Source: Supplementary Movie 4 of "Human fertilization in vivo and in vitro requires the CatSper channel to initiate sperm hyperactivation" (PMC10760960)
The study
The authors test CatSper function in sperm from men undergoing a fertility workup, and compare the motility and flagellar beat of sperm from donors with those of sperm from men with a homozygous deletion of CATSPER2, which encodes a pore-forming subunit of the channel.

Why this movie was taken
It shows a human CATSPER2-/- sperm, incubated under capacitating conditions, with its head tethered to the chamber surface. The bath contains 2 µM caged progesterone, released by a UV flash (365 nm, 2 s). Imaging is dark-field, so brightness is scattered light and there is no fluorescent marker. Single panel; the yellow frame and the label "+Progesterone" mark the part after release. The methods give recording at 135 frames per second, 15 s before and after release; playback speed is not stated, and there is no printed clock or scale bar. A matching movie shows a donor control sperm.

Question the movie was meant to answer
How does the tethered CATSPER2-/- sperm move and beat its flagellum before and after progesterone is released, and does anything change?

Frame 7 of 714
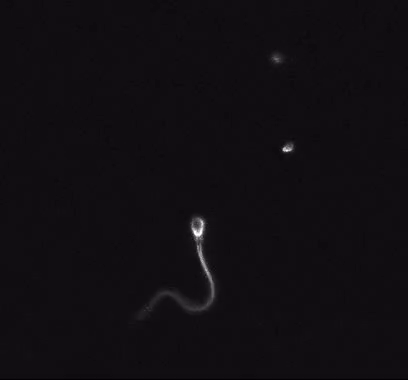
This is a single human sperm held by its head, so the work of its motor, the flagellum, shows up as bending of the tail instead of forward swimming. In a normal flagellum, dynein arms slide the axoneme's microtubule doublets past one another, and regulated switching of that sliding sends bends from the neck toward the tip. Calcium tunes how asymmetric and how deep those bends are. In human sperm, much of that calcium enters the principal piece through CatSper, which opens with alkaline pH and depolarisation and is strongly promoted by progesterone. This cell lacks CATSPER2, a pore-forming subunit, so it should have no working channel. The flash will therefore test whether progesterone can alter the beat by any other route.

No progesterone has been released yet. The head is oval and the flagellum is continuous and fairly straight through the midpiece, then makes a deep bend in the principal piece, followed by a shallower opposite bend toward the tip. That shape fits a wave caught mid-travel, suggesting that the axoneme can form alternating bends without CatSper. The distal tail scatters less light, probably because it is thinner and partly out of focus. One frame cannot give beat frequency or symmetry.

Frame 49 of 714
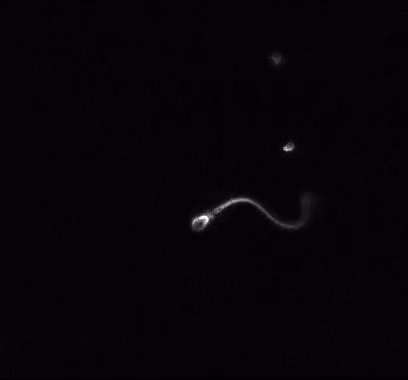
The flagellum is beating and also turning the whole cell around its tethered head. With the head anchored, the net sideways push of the beat acts as a torque: the head stays put while head and tail swing together through roughly a third of a turn, with a net counterclockwise sense as viewed. Steady net rotation implies a beat that is not mirror-symmetric. In other work on tethered human sperm, a second-harmonic component of the beat dominated such turning, and average curvature tracked it only weakly [PMC5680276]. Before progesterone, this asymmetry does not need CatSper; it probably reflects built-in axonemal or accessory-fibre asymmetry, though an off-centre attachment or drag near the surface could contribute.

The tail passes through opposite bend phases, confirming an active beat. Curvature remains modest near the neck and deepens distally, while the tip blurs, consistent with fast movement or bending out of the focal plane. These widely spaced views cannot give beat frequency.

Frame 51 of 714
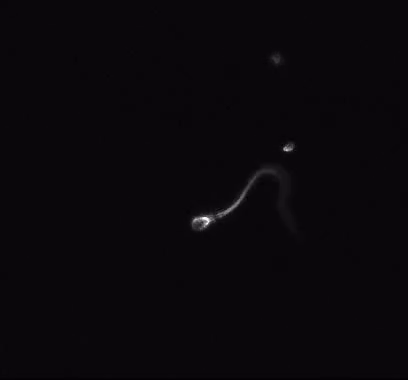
The axoneme is sending a bend along the flagellum from neck to tip, and the simplest reading is that one wave is caught in two positions. The bend that lay just beyond the midpiece now sits in the distal half of the tail and is sharper, while a bend of the opposite sense has formed behind it near the neck. That fits dynein-driven sliding switching between opposing sides of the axoneme, with the distal tail bending more easily because the outer dense fibres and fibrous sheath thin out there. None of this has required CatSper, and no progesterone has been released. Without known frame timing, a whole skipped beat cannot be excluded, so frequency stays open.

The head has rocked slightly clockwise, probably from the reaction torque of the beat. The counterclockwise turning is therefore a net motion, with back-and-forth rocking within each beat.

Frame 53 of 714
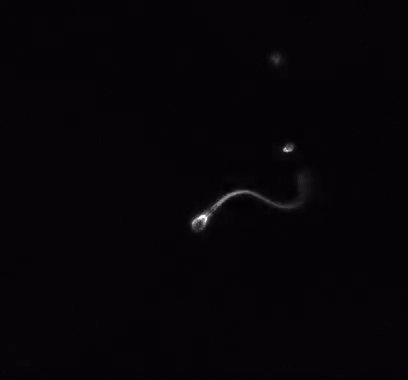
The axoneme has moved on by about half a beat, with the bend pattern now nearly the mirror image of the previous one. The bend that was forming near the neck appears to have run into the distal half and sharpened there, so the tip now turns the opposite way. Behind it, the proximal tail has started a new bend of the other sense, and the earlier distal bend has probably run off the tip. This supports the travelling-wave reading: dyneins on opposing sides of the axoneme take turns driving sliding, and that switching works here without CatSper.

The head has rocked back counterclockwise, as expected if it recoils against each reversal of the proximal bend. Distal bends of both senses are deep, so whatever asymmetry turns the cell is probably modest and not an obvious one-sided, hyperactivated-like beat. The frame timing still cannot exclude skipped beats, and progesterone has not been released.

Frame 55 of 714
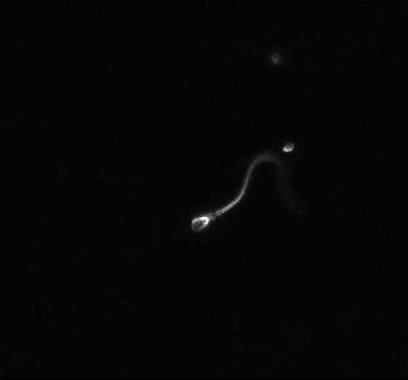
The axoneme has gone through another half beat, so the bend senses along the tail have reversed again and resemble those two views earlier. The bend that arched just beyond the midpiece has travelled into the distal half and deepened into a tight arch, turning the tip back the other way. Behind it, dyneins have begun a shallower opposite bend in the proximal tail. The head has rocked clockwise with this reversal, again tracking the proximal bend.

The pattern thus returned after about four movie frames. That gives the rhythm only in movie frames: without a clock or known playback speed it cannot be turned into hertz, and a faster beat sampled with skipped cycles would look the same. The distal arch looks at least as deep as its predecessor of opposite sense, so the beat is still alternating with no strong one-sided bias. The distal tail is very faint, probably lifted out of focus, so the wave may be partly three-dimensional. This remains the pre-progesterone baseline.

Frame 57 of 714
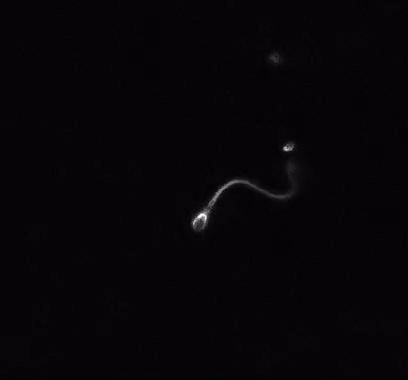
The axoneme has switched again: both bends are now the opposite sense to the last view, so the tail is back near its shape two views ago. Dynein-driven sliding has built a broad arch just beyond the midpiece, while the distal tail curls the other way. The simplest reading is that the earlier shallow proximal bend travelled outward and deepened. The head has rocked counterclockwise, again following the proximal bend, while its front part stays anchored. The faint, blurred tip still suggests bending out of focus.

Two consecutive cycles of alternation show that this sperm without CatSper repeats its beat regularly, with strong bends on both sides, before any progesterone. Views about half a beat apart cannot by themselves prove neck-to-tip travel, which I infer partly from known sperm mechanics. The same images would arise from any beat that advances an odd number of half cycles between them, so the absolute frequency stays unknown.

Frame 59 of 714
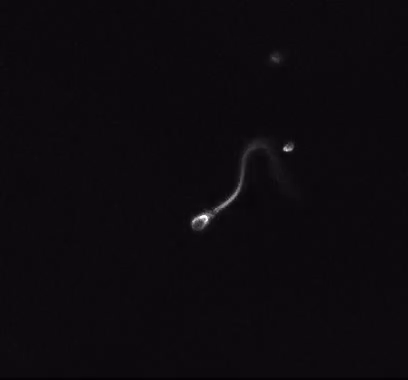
The axoneme has reversed once more, returning the tail close to its shape two views ago, so the alternation persists without CatSper and before progesterone. Dynein-driven sliding has put a shallow bend in the proximal principal piece and a deep arch of the opposite sense in the distal half, with the tip folded back toward the level of the head. The head has rocked clockwise, again following the proximal bend.

Comparing the two half beats, bends of the arch's sense look somewhat deeper than their opposites, both near the neck and distally. That may be the modest asymmetry behind the cell's slow net turning, probably a small built-in average curvature. It is tentative: the two views may not sit at matching phases, and the faint, out-of-focus tip hides part of each distal bend. This refines my description of strong bends on both sides, and gives a baseline asymmetry against which to judge progesterone.

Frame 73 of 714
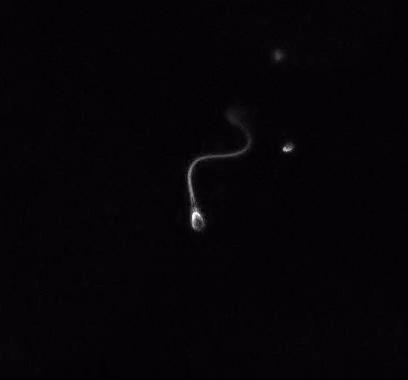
The beat is slowly steering the tethered cell: comparing matching beat phases, the whole sperm has turned roughly 35–40° counterclockwise about its anchored head over a few beats, while the head still rocks within each beat. The axoneme keeps alternating, with a sharp proximal bend, an opposite distal bend and a blurred tip now, so the turning comes from an ongoing beat without CatSper and before progesterone. The bend senses have reversed at every new image throughout, so the four-frame rhythm has held.

The asymmetry noted earlier recurs. Clockwise bends, followed from head to tip, are deeper: near the neck they reach close to a right angle, against roughly half that for the opposite sense. A tail curved this way on average would direct its thrust toward the head along a line that misses the tether, giving counterclockwise torque, so a mean curvature may contribute to the turning. In other work on tethered human sperm, however, the beat's second harmonic mattered more [PMC5680276], and these views cannot separate the two.

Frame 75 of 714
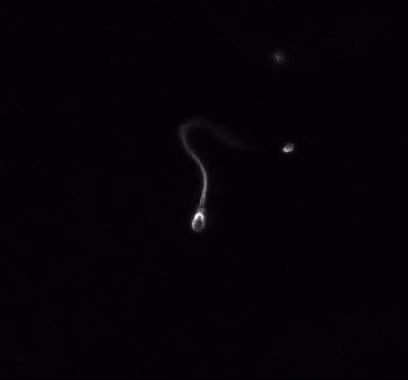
The axoneme has gone through about another half beat. The clockwise bend near the neck appears to have moved roughly a quarter of the visible tail length outward, deepening from about a right angle to an arch that folds the tip back sideways. Behind it, dyneins have built a shallower counterclockwise bend of about 45°, and the previous distal bend has probably run off the tip. The head has rocked clockwise, as before when the proximal bend takes this sense.

This half beat again shows deeper clockwise bends. The difference is clear near the neck but smaller distally, where both senses turn the tail well past a right angle and blur hides part of the tip. The built-in mean curvature may therefore be set mainly in the proximal tail, although bends caught at unmatched phases could exaggerate it. The asymmetry exists without CatSper or progesterone, so asymmetry alone after release would not count as a response.

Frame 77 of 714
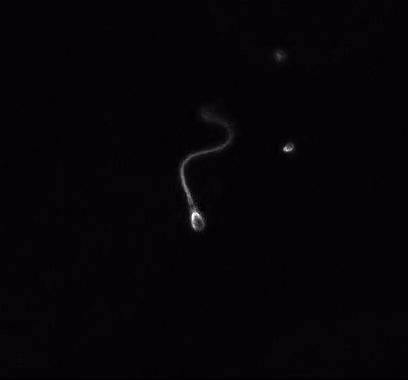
The axoneme has reversed again, returning to about the shape it had two views ago, still without CatSper or progesterone. The shallow counterclockwise bend near the neck now lies in the distal half, deepened from about 45° to nearly a half turn, while dyneins have built a new clockwise bend of nearly 90° behind it. The head has rocked counterclockwise by about 30°, again tracking the proximal bend.

A third bend is visible this time: the tip curls clockwise, probably the remnant of the previous deep arch nearing the end of the tail. Three alternating bends in order strengthen the neck-to-tip travelling-wave reading, though skipped cycles remain possible. The distal counterclockwise bend is about as deep as the earlier clockwise arch, which supports placing the mean curvature mainly in the proximal tail. The shape changes in one movie step and then holds, so the movie may repeat images, which could confound frequency estimates.

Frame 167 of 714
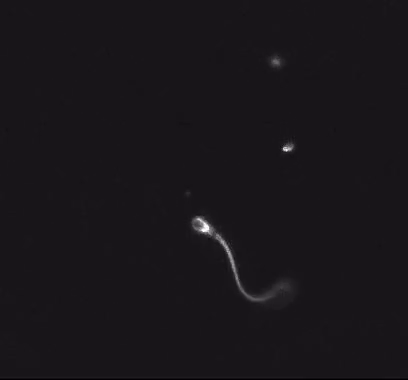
The asymmetric beat keeps turning the tethered cell the same way: head and tail have swung steadily counterclockwise through roughly 225°, nearly two-thirds of a turn. The average pace, about 2.5° per movie frame, is close to the earlier turning, so this baseline drive is sustained without CatSper or progesterone. Consistent one-way turning also argues that the sperm does not flip over, which should reverse the apparent direction; in other work, tethering the head likewise prevented rolling [PMC5680276].

Dyneins continue to build alternating bends along the flagellum. Now a shallow clockwise bend near the neck precedes a counterclockwise bend of about 110° further out. Clockwise arches over this interval typically reached 145°, at times nearly 180°, against about 95–130° for the opposite sense. Averaged over all beat phases, the tail keeps a net clockwise bend of only about 30°, small beside the beat itself, and most of it builds up between the proximal tail and the middle.

The cell pivots about a fixed point roughly a third of the way back from the front of the head, so the attachment is probably under the front half.

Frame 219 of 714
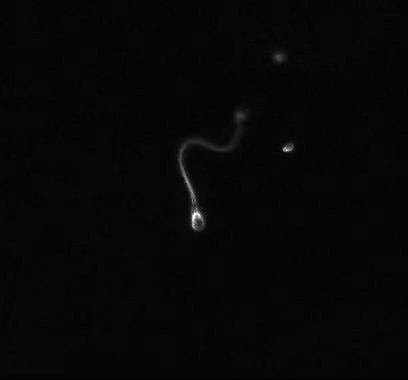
The sperm's asymmetric beat keeps driving it round its tether at an unchanged pace: head and tail have turned about another 130° counterclockwise, roughly 2.5° per movie frame. Within-beat rocking of the head makes this approximate, but it matches the earlier pace. The neck end of the head sweeps round while its front part stays almost in place, as expected if the tether lies under the front half.

Dyneins are still building alternating bends: now a clockwise arch of about 120–135° beyond the midpiece is followed by a counterclockwise bend of about 100°. Across this interval, clockwise arches are typically around 140°, while opposite bends are typically near 95° and reach about 130°. The bias is modest and builds up mainly through the proximal and middle tail, which would leave a mean clockwise curvature; whether that or a second-harmonic part of the beat supplies the torque cannot be told here. This steady asymmetry without CatSper, before progesterone, gives a stable turning rate for comparison after release.

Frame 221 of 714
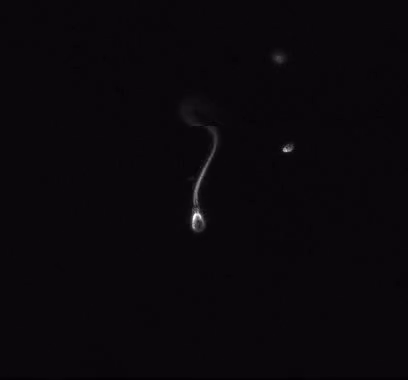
The axoneme has moved on by about half a beat, reversing the main bend in the middle of the tail, still without CatSper and before progesterone. Where a clockwise arch stood, the flagellum now runs fairly straight past the neck with a shallow clockwise curve, then turns counterclockwise by about 100–120°. The faint tip curls clockwise beyond it, most likely the previous arch nearing the end of the tail. Three alternating bends again fit dynein-driven waves running neck to tip.

The image breaks across this bend, so the distal part may belong to a slightly different moment and its depth is approximate.

The head has scarcely rotated, although the tail reversed, so recoil does not appear equally at every reversal; its size probably depends on the phase captured.

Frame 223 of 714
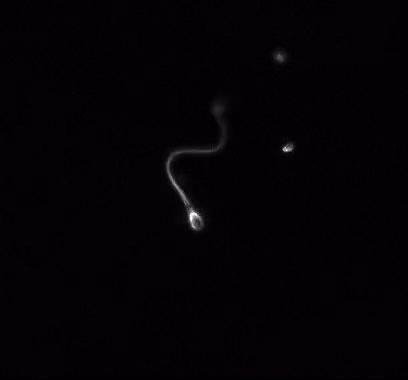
The axoneme has carried its bends further along the tail, still without CatSper and before progesterone. The shallow clockwise curve just past the neck has become an arch of about 120° in the mid-tail, and the counterclockwise bend ahead of it now lies in the distal half at about 100°. Both appear to have moved outward by about a quarter of the visible tail, keeping their spacing, while the earlier clockwise tip bend is no longer seen and has probably run off the end. This paired shift fits dynein-driven waves running neck to tip, though skipped cycles remain possible.

The shift is closer to a third of a beat than a half, so my "half beat" steps were approximate.

The head has rocked counterclockwise by about 15°, and the midpiece has swung more, as expected when the proximal bend takes the clockwise sense. With the two bends nearly equally deep here, the asymmetry that turns the cell looks modest at this phase.

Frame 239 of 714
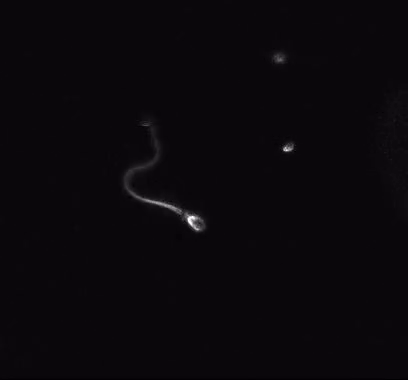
The asymmetric beat is still turning the tethered sperm at its baseline pace. The flagellum is now near the same beat phase as last time, and its midpiece has swung about 40° counterclockwise, or about 2.5° per movie frame, while the front of the head stays put. The head itself has turned somewhat less, which probably reflects a small phase mismatch or flexing at the neck.

Between these views, dyneins reversed the mid-tail bend and restored it several times, one reversal at every new image. The clockwise arch is now about 140–150°, followed by a counterclockwise bend of about 90°. When the mid-tail bent counterclockwise during the interval, it reached only about 80–100°. This supports a mean clockwise curvature alongside whatever harmonic asymmetry the beat carries. The rhythm is thus regular from image to image, but because each image falls about half a beat, or an odd number of half beats, after the last, its frequency remains unresolved.

The background is slightly brighter, but no label marks progesterone release, so I read this as baseline without CatSper.

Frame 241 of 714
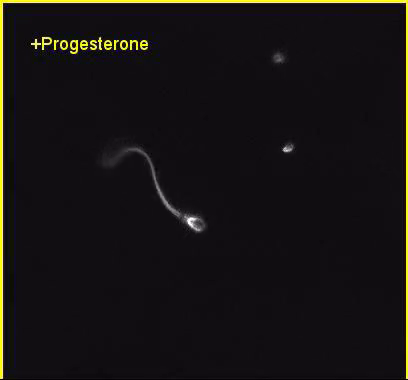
The bath now contains released progesterone, but the flagellum's first labelled shape looks like an ordinary continuation of its baseline beat. Dyneins have reversed the mid-tail bend: the flagellum curves clockwise by about 40–45° past the neck, then counterclockwise by about 100–110° toward its blurred tip. This sperm passed through nearly the same shape before release, so the reversal is not a response. The head has kept its position and turned only about 10°, and the beat has moved on by its usual half cycle, so the views either side of release probably lie close together in time.

In normal human sperm, progesterone opens CatSper and calcium enters within about a second. A popular model has the lipid hydrolase ABHD2 removing an inhibitory lipid, 2-arachidonoylglycerol, but later work found ABHD2 activity unnecessary and unaffected by progesterone [PMC13429874], so the receptor step is unsettled. In CATSPER2-deficient sperm, hormone-evoked calcium influx is abolished [PMC8350739]. One view this early cannot rule out a slower response.

The label appears a third of the way through, which does not fit equal 15 s halves played evenly, so the movie's length gives no time scale.

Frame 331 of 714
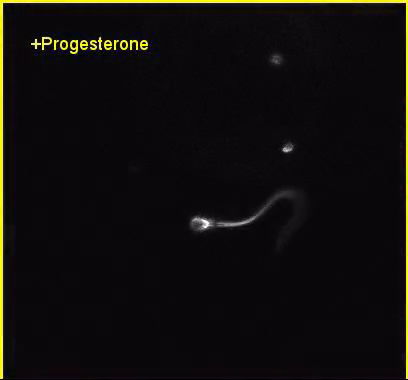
The sperm keeps its baseline motor pattern after release, with no visible response to progesterone. The asymmetric beat has driven it counterclockwise by about 220° around the tethered front half of its head, or 2.4° per movie frame, within the scatter of the earlier 2.4–2.7°. Its beat also advances by about half a cycle per new image, as before, so both clocks in the movie, turning and beating, run on together.

Dyneins still build alternating bends: the flagellum now curves counterclockwise by about 45° past the midpiece, then clockwise by roughly 150–170°. Clockwise arches are typically near 150° and opposite bends near 95°, reaching about 140°, which matches the range before release.

In other work on tethered human sperm, progesterone strengthened the beat's second harmonic, sped up the turning and slowed the beat [PMC5680276]. The donor control shows that kind of response: both tethered donor sperm come to turn about twice as fast, one of them within the first 60 movie frames after release. Its absence here fits the missing CatSper calcium entry and argues against an obvious bypass in this cell. Beating also survived the UV flash.

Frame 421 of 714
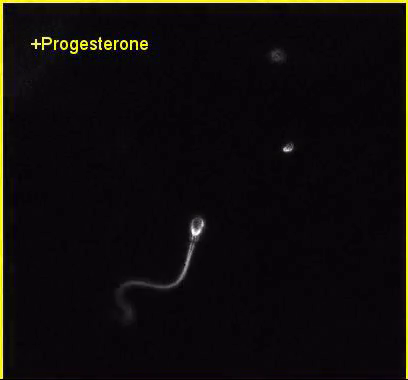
The sperm still beats and turns as it did before release, so progesterone is producing no visible delayed response. Its head and midpiece have swung about 230° counterclockwise around the tethered front half of the head once within-beat rocking is averaged out, or about 2.6° per movie frame, as at baseline. The raw difference between the two end views is larger, near 255°, only because they catch opposite proximal bends.

Dyneins still alternate the bends: the flagellum now curves clockwise by 75–85° beyond the midpiece, then counterclockwise by about 120–135° toward the blurred tip. Clockwise arches still reach 150° or more, without a lasting one-sided deepening. The built-in asymmetry therefore seems to persist without added calcium drive, as expected when progesterone has no CatSper to open, though calcium was not measured.

The flagellum also still advances by about half a beat between new images, just as before release. Turning and beat phase per image would both shift if the playback interval had changed, so their joint constancy suggests equal sampling and an unchanged beat, although whole skipped cycles remain invisible.

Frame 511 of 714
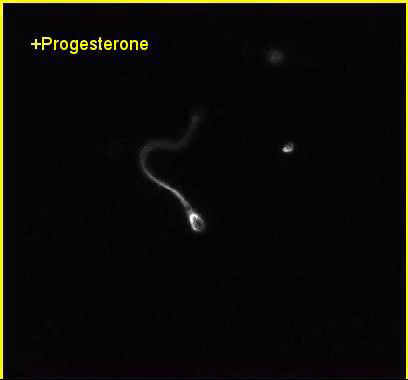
The CatSper-less motor still runs as it did before the flash, and no late response to progesterone has appeared. The asymmetric beat has turned the head and midpiece about 240° further counterclockwise around the tethered front half of the head, roughly 2.6–2.7° per movie frame. Since the label appeared, the sperm has made nearly two full turns at a mean of about 2.6°, matching baseline. The small differences between intervals are no larger than those seen before release.

Dyneins now hold three alternating bends in the flagellum: a shallow counterclockwise one near the neck, a clockwise arch of about 150°, and a counterclockwise bend of about 65–70° toward the tip. Similar three-bend waves and equally deep clockwise arches occurred before release.

The axoneme can therefore sustain its beat and steering, while the progesterone adjustment appears absent. In the female tract, that loss would probably hinder the switch to powerful hyperactivated beating needed to penetrate the egg coat.

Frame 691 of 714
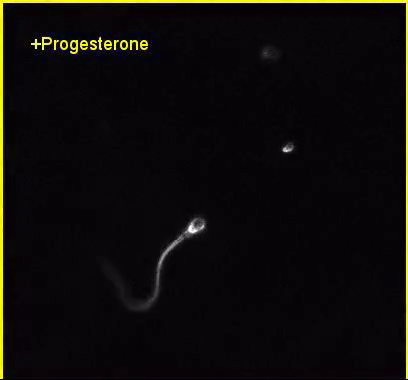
The CatSper-less flagellum is still beating and turning the cell near the end of the recording, and no late response to progesterone has appeared. The cell swept counterclockwise through one full turn and about another quarter around the tethered front half of its head, roughly 455–460° in all, or 2.5–2.6° per movie frame, which matches baseline. It neither paused nor reversed on the way.

Dyneins now hold a counterclockwise bend of about 45° beyond the midpiece and a clockwise arch of about 145–160°, almost the shape seen earlier after release. Bend depth and asymmetry show no lasting shift.

In other work, soluble adenylyl cyclase, which bicarbonate stimulates, makes the cAMP that supports basal beating; sperm of men lacking it were immotile until given cAMP [PMC11855772]. That pathway probably keeps this axoneme running, while the missing channel leaves progesterone no calcium entry to trigger. This is one cell, without a calcium readout.

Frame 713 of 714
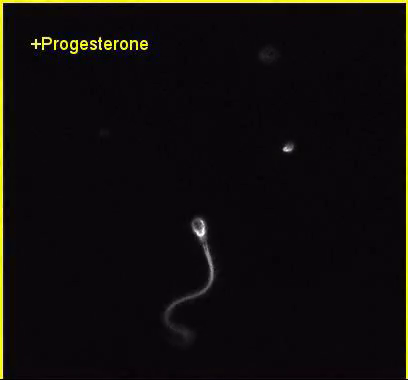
The CATSPER2-null flagellum is still beating and steering at its baseline pace as the recording ends, so progesterone has produced no visible response. With within-beat rocking averaged out, the midpiece turned about 55° counterclockwise around the tethered front half of the head, or about 2.5° per movie frame.

The axoneme has reversed its bends since the last view. It now curves clockwise by about 85° beyond the midpiece, then counterclockwise by about 115–135° toward the tip, almost repeating an earlier post-release shape. In between, the flagellum switched at every new image between this shape and its near mirror image, a clockwise distal arch behind a shallow opposite bend, so it beat throughout, sampled about half a cycle apart as it was before release.

Basal dynein-driven bending and its built-in asymmetry therefore persist in this cell without CatSper. The likeliest missing step is progesterone-triggered calcium entry that would reshape the beat; calcium was not measured here. The donor control shows that released progesterone can work in this assay: after the flash donor sperm turn about twice as fast or more and fold their tails into tight loops.

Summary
A human sperm without CATSPER2 keeps its flagellum beating and steering for the whole movie, using motor machinery that needs neither CatSper nor progesterone. Dynein-driven sliding of axonemal microtubules probably produces the alternating bends, and their successive positions fit waves running from neck to tip (frames 51–59, 73–77, 221–223). Clockwise bends are usually deeper than their opposites (typically about 145° against 95°), leaving a phase-averaged clockwise bend of about 30°, built up mainly through the proximal and middle tail. That asymmetry, with or without a second harmonic of the beat, turns the cell counterclockwise about a tether under the front half of its head, while the head rocks within the beat.

From frame 7 to the label at frame 241 the cell made about 1.6 turns, near 2.55° per movie frame. From 241 to 713 it made about 3.4 more at the same pace, without a pause or reversal. Bend depths were the same in both periods. With no printed clock, these rates cannot be converted to seconds. In normal human sperm, progesterone opens CatSper and the calcium that enters reshapes the beat; that step appears to be missing here, as expected from the abolished hormone-evoked calcium influx in CATSPER2-deficient sperm [PMC8350739].

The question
Before release, the tethered CATSPER2-/- sperm beats with alternating, modestly asymmetric bends and turns steadily counterclockwise. After release it does the same: turning rate, bend depths and the net clockwise bend are unchanged. Its beat advances by about half a cycle between distinct images in both periods (about 183° before, 180° after, modulo whole beats). Because turning and beat phase per image both stay constant, the two periods were most simply sampled alike and the beat did not change speed, although whole skipped cycles would be invisible.

The matching donor movie shows that the release works and that these measures can detect a response. One donor sperm goes from about 2.5° per movie frame to 5.6° soon after the label and then 6–7°. The other goes from about 2° to 4–5°. Their tails fold into tight loops, and the rhythm from image to image shifts, as a slower beat would produce. The movie therefore answers the question clearly for this one cell. Absolute beat frequency and calcium are not measured.

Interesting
First, steady one-way turning shows a built-in asymmetry that does not depend on CatSper. I am confident of the turning and of a small mean clockwise curvature, less of which feature drives the torque: in other tethered human sperm the second harmonic dominated and average curvature tracked turning only weakly [PMC5680276]. Images half a beat apart cannot resolve that harmonic. Tracing the full-rate waveform and calculating torque from each component, across many cells, would separate these.

Second, the consistent turning direction gives no sign of the cell flipping over, although the defocused distal tail hints at out-of-plane bending. Tethering is known to stop human sperm rolling [PMC5680276], so the tether probably accounts for this. Yet one donor sperm reversed its turning direction late after release, so the tether does not always fix the direction; a flip or a change in the beat's asymmetry are both possible there. Confidence is low; three-dimensional imaging of tethered cells would test it.

Third, the CatSper-null cell sustains deep bends without the donor cells' shift to tight folding and faster turning, so basal beating and the progesterone response look separable. Confidence is moderate, with one null cell and two donor cells. Calcium imaging, more cells, and a way to bypass CatSper, such as a calcium ionophore, would show whether the null axoneme can still respond when calcium rises.

